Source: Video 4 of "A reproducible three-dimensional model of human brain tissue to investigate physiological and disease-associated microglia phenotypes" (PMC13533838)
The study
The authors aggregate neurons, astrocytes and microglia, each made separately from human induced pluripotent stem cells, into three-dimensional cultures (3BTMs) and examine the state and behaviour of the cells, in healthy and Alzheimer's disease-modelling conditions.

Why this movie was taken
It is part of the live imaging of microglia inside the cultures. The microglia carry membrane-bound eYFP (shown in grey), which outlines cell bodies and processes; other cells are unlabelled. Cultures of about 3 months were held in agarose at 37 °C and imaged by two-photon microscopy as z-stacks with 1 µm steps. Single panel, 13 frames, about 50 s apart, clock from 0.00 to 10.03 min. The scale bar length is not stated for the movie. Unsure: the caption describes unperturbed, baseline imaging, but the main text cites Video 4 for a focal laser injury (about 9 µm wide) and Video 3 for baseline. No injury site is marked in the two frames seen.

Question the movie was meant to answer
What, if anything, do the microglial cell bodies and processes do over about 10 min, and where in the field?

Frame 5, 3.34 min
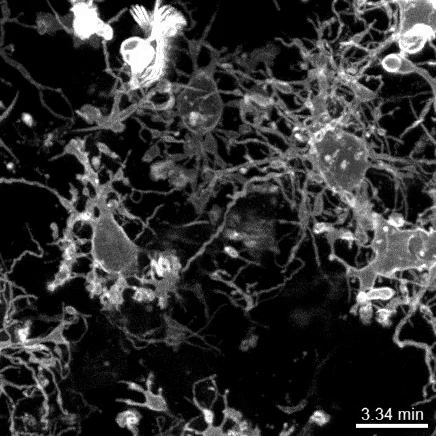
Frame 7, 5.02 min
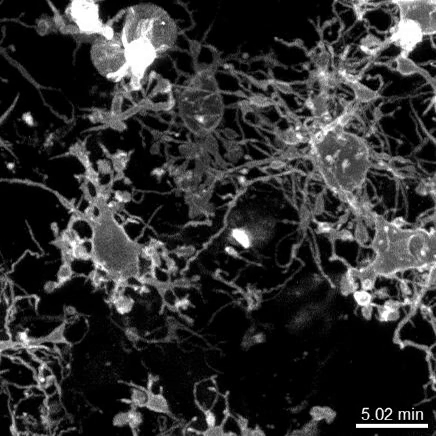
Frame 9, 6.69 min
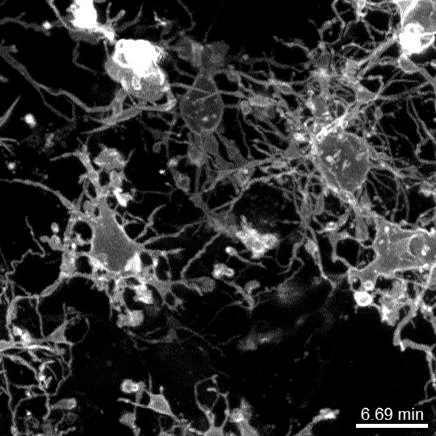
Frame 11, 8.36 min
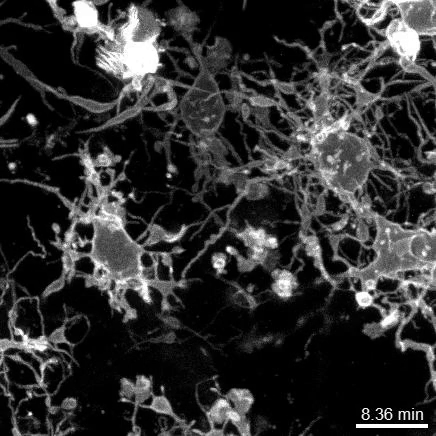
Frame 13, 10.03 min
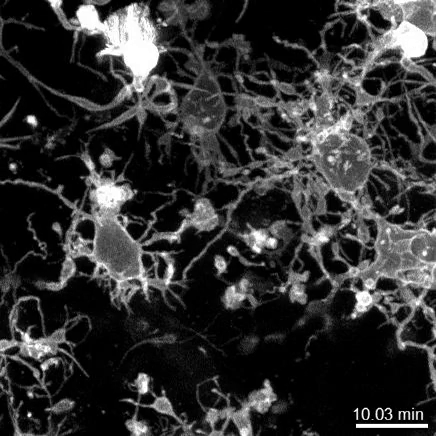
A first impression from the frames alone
One microglia appears to move its main ruffling site from base to apex while the body stays put. Seen: bulbous lobes and a ruffled cluster sit at the base and flank in frames 5-7, with bright basal membrane still present at frame 9. By frames 11-13 the base carries mainly thin finger-like branches, while the branches above the body merge into a rosette (frame 12) and a bright compact mass (frame 13). Inference: the two poles may compete for a limited supply of membrane or actin regulators, giving a switch in polarity without migration. The notes describe local control, but a hand-over between poles would mean the branches are coupled. One example could be coincidence.

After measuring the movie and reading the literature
Microglia's lively patches flicker around a still body
In one human microglia filmed for ten minutes, broad membrane lobes at the lower end shrank in the last minutes while a bright tuft formed at the upper end, but for most of the movie both ends were busy together and a third side grew at the same time as the tuft.

Whether the two ends of this cell are coupled cannot be settled from this movie. When a hand-over late in the movie was planted in unrelated regions, the correlation test found it only 12-52 % of the time. There is no actin label and no depth stack, so the cause is untested.

What is seen: one exchange in one cell, in the last 3 of 13 frames. The soma stays within 1.6 px of the drifting field. Basal lobes thin to finger-like branches while a rosette, then a bright mass, forms above the body. From frame 10 to 13 apical lobe area goes from 29 to 58 % and basal from 30 to 15 %. Both changes are large: in size-matched controls only 1.3 % of 154 rose as much and 0 of 146 fell as much. Part of the apical mass is saturated.

The wider story does not hold. Basal lobes peak in frames 9-11, not 5-7. The apex was lobed in frame 1 and again in frames 8-9, when the base was rising too; over frames 1-10 the lobe areas correlate at +0.53. A right-hand branch grows together with the apex. This looks like several flaring sites, not a seesaw with two seats. Among 4 other cells none shows clear opposition of lobes between opposite sides, though two have almost no lobes to compare.

Evidence against my reading: pole intensities correlate at -0.48, and -0.64 in frames 5-13, which 5-13 % of unrelated pairings match. I suspected a depth shift, since fibres below the base fade and another cell dims, but correcting for that fading strengthens the opposition to -0.70. Depth may contribute; it does not explain the exchange.

Video 1 is the same field after laser injury, which identifies the main movie as baseline. The tapered cell is dark at its start, so it cannot be followed.

The paper reports constant surveillance and similar extension and retraction speeds; its figures could not be opened. The nearest paper, on 3D rat microtissue, describes stationary somas with processes that continually extend and retract. Competition between protrusions is known in neutrophils. The best reading, about 65 %, is ordinary local surveillance with a coincidental exchange at the end; competition for shared supplies, about 12 %, is inference. Longer full-depth recordings of many cells would decide.

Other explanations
1. Change of imaged depth as main cause of basal loss (about 12 %). For: faint fibres below the base fall from 29-32 to 12-15 grey, the upper cell dims from 72 to 54-59, soma outline grows. The tapered cell is dark and the right-hand cell dimmer at the start of Video 1, which could be a different slab or, for the tapered cell, laser damage. Against: base signal barely follows the depth proxy (r -0.15) and the pole opposition survives its removal (-0.70); basal fingers stay sharp in frame 13.
2. Competition for shared membrane or actin regulators (about 12 %, raised after the matched controls and depth correction). For: large late exchange; known in neutrophils. Against: joint rise in frames 1-10, simultaneous third site, no clear case in 4 other cells. The cell box holds 50-58 grey but includes neighbours, so it does not show a fixed budget.
3. A local target at the apex, such as debris being engulfed (about 8 %): unlabelled, untested.
4. Saturation or projection (a few per cent): inflates frame 13 brightness but does not make the rosette of frame 12 (1.9 % saturated).

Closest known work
Nearest: PMC13193015 (passages opened): in 3D rat cortical microtissue, microglia have relatively stationary somas and processes that continuously extend and retract, with fluctuating counts per cell. Same behaviour; differs in species and in not comparing poles in the passages read. PMC5783715 (passages opened): continual extension and retraction in all directions in rodent slices and in vivo. PMC4900667 (passages opened): membrane tension as a global inhibitor letting protrusion sites compete, in migrating neutrophils. PMC10553818, PMC13279283 (abstract openings only): competing fronts and Rac/Rho coupling in migrating cells. Left as new: only a single late pole exchange in one stationary human microglia, unrepeated. Eight searches turned up no report of such a hand-over.

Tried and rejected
Splices or repeats: neighbouring frames correlate 0.80-0.88, no duplicates. Lateral drift: removed by registration. Circular-shift null: too few frames and answers differ by measure. Box placement: jittered intensity r -0.85 to -0.09 over the whole movie, lobe r -0.20 to +0.46, so the sign depends on the measure. Planted hand-overs: low power. Depth correction: did not remove the opposition, against the depth rival. Opposite sides of 4 other cells: intensity r -0.47, +0.42, -0.07, +0.27; the -0.47 cell (upper) also dims overall. Video 1 neighbour: two sides r = +0.78, but injury and one-sided fading make it a poor control.

